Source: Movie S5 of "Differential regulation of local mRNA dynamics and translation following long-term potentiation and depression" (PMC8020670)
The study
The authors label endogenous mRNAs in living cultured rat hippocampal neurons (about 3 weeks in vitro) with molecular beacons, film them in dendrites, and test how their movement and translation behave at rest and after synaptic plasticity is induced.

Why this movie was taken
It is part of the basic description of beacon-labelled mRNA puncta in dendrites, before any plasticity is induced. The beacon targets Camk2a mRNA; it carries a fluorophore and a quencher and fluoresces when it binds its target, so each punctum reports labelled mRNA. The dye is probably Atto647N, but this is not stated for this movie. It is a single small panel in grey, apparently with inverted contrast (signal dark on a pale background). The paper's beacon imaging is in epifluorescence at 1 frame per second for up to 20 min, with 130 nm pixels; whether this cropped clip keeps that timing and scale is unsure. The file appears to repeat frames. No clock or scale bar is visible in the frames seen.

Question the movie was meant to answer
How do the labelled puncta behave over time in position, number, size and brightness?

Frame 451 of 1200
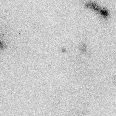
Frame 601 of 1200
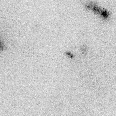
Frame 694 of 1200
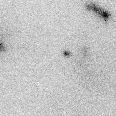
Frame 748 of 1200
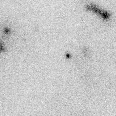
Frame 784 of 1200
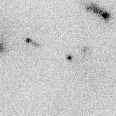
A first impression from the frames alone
Particles appear to use two side-by-side lanes, and the joined granule seems to return on its partner's lane, not the one it came on. I estimated positions by eye from the contact sheets, relative to the streak's bright end to remove drift. The slow particle's outward course (377) lies almost exactly on the course of the later bright traveller (955-1045). The shuttler at 582, the tailed runner at 784-811 and the returning joined granule at 1163-1198 lie one to two spot widths to the side. The lanes draw closer toward the place where the union happened. Inference: separate microtubule bundles, or two converging neurites, with the union made where they converge and the merged cargo then taking the partner's track. Lane choice could explain why some meetings are bypasses and others unions. The notes mention one parallel track but not a lane change after union.

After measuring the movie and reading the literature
Dendritic mRNA granules spread across several lateral paths
In this one filmed dendrite segment, mRNA particles really do travel along side-by-side paths up to about 1.2 micrometres apart, but the paths are not two clean lanes, and the one joined granule did not retrace its partner's final approach.

The geometry survives measurement in part; the story built on it does not. Two of its claims came out negative: two clean lanes, and return on the partner's track. Whether the paths are microtubule bundles cannot be tested, because nothing in the clip labels tubulin or membrane.

The clip drifts smoothly, and separate reference features agree. With drift removed, particle positions form a split band that pinches near x 58-70. At 130 nm per pixel, the widest split is about 1.2 µm, against localisation noise of 0.2-0.55 pixel. The slow particle does lie on the bright traveller's course (0.00 ± 0.74 pixel) and the tailed runner is 6.6 pixels away. The union does occur at the pinch.

Pass-by-pass positions, however, fill the width, and a two-component fit clearly wins in only 3 of 7 segments. In the single union seen, the joined granule runs 3.5 pixels from the tailed runner and 5.6 from the bright traveller. Its partner swung from +5.5 to -1.8 pixels during its last approach. The paper's own -3 s panel places it at about -2 where the joined granule later passed at about +1. The match holds at one position only. Of about nine meetings one ended in union; four earlier meetings of apparently the same pair, with gaps of 1.4-1.8 pixels, did not, and the gap before union was also about 1.8. Two wide passes (about 4 pixels) were bypasses, so separation may permit passing but closeness does not bring union.

The plainest reading is one dendrite with cargo spread over several persistent paths. Two of two bright shuttling particles roughly repeat their own path in both directions. In Movie S6, one beta-actin dendrite, paths spread 8-11 pixels within a visible shaft about 11-15 wide, with two spots side by side in 71 frames. Against a simple width rule, fitted shaft width there does not follow path spread closely, and parked particles here slide sideways by 1.6-1.9 pixels. Two neurites remain possible.

The source paper reports the fusion event but, in the passages and figures opened (Figs 1-3, S1), no lateral analysis. Spatially separated microtubule bundles in cultured rat hippocampal dendrites are established. What remains is a modest live example from one clip. A useful follow-up would co-label stable microtubules and the membrane and compare many unions.

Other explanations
Two converging neurites: about 20%. For: no membrane marker; median image shows no clear outline; D and C keep to their own sides. Against: intermediate positions are filled, B crosses the gap within about 3 s, and S6 shows similar split paths in one visible shaft.

Dendrite moving sideways between passes: about 5%. For: parked lateral slides of 1.6-1.9 px. Against: upper and lower use alternates (A and D up, C down), reference features drift smoothly.

Registration or localisation artefact: under 2%.

Joined cargo takes its partner's track: about 3-5%, n = 1. For: 0.3 px agreement at x 39. Against: 3-5 px mismatch elsewhere.

Lane choice decides union or bypass: not supported. Of about 9 meetings, 5 were between A and the particle called B: 4 without lasting union (509, 551, 561-567, 575) and 1 union (587). Lateral gaps just before or after the non-union meetings were 1.4-1.8 px (509, 549, 555, 569) and about 1.8 px two frames before the union (585). Two wider bypasses had 3.8 px (233) and 3.9-4.7 px (1061, 1067). So wide gaps went with bypass in 2 of 2 measured cases, but narrow gaps did not predict union. Gaps at the other two passings (frames 23-25 and 379-381) could not be measured side by side.

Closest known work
Nearest, opened in passages: PMC5746200. Rat hippocampal dendrites contain spatially separated microtubule bundles with preferred polarity, enriched at lateral scales below 600 nm, that bias motors. Same: laterally distinct tracks in one dendrite. Differs: motors on extracted, fixed cytoskeleton; no mRNA. What is left as new: only that live beacon-labelled Camk2a puncta spread over such a width in one clip.
PMC8416025 (passages opened): acetylated core and tyrosinated shell in dendrites; fixed, no cargo.
PMC11275876 (passages opened): cites the source's fusion events; fixed-tissue FISH.
PMC6639396 and PMC10946522 (abstract openings only): Rgs4 granule and beta-actin/Arc mRNP movement in dendrites; openings do not mention lateral lanes.
PMC2749942 (abstract opening only): kinesins differ in track choice in COS cells.
In six searches no paper was seen on a granule's lateral path before and after union.

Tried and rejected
Drift or rotation as the cause. Strict two-lane model. Lane as a direction label: C and D each use one side both ways. My first automatic test of D's return failed (2.3 ± 2.6 px); the frame list shows dim second particles at x 15-17 had been mixed in, and D itself repeats its path within about 1-2 px. Some pass windows in a check mix particles the same way. A crude half-height shaft width in S6 was replaced by a Gaussian fit with sloping background. Spot width as a depth marker: no clear relation by eye. Weak false spots at frames 674-722 were filtered. Even frames were unavailable except through Fig. S1C. S6 drift (about 1 px) was not corrected. Per-frame BIC overstates confidence because frames are not independent.

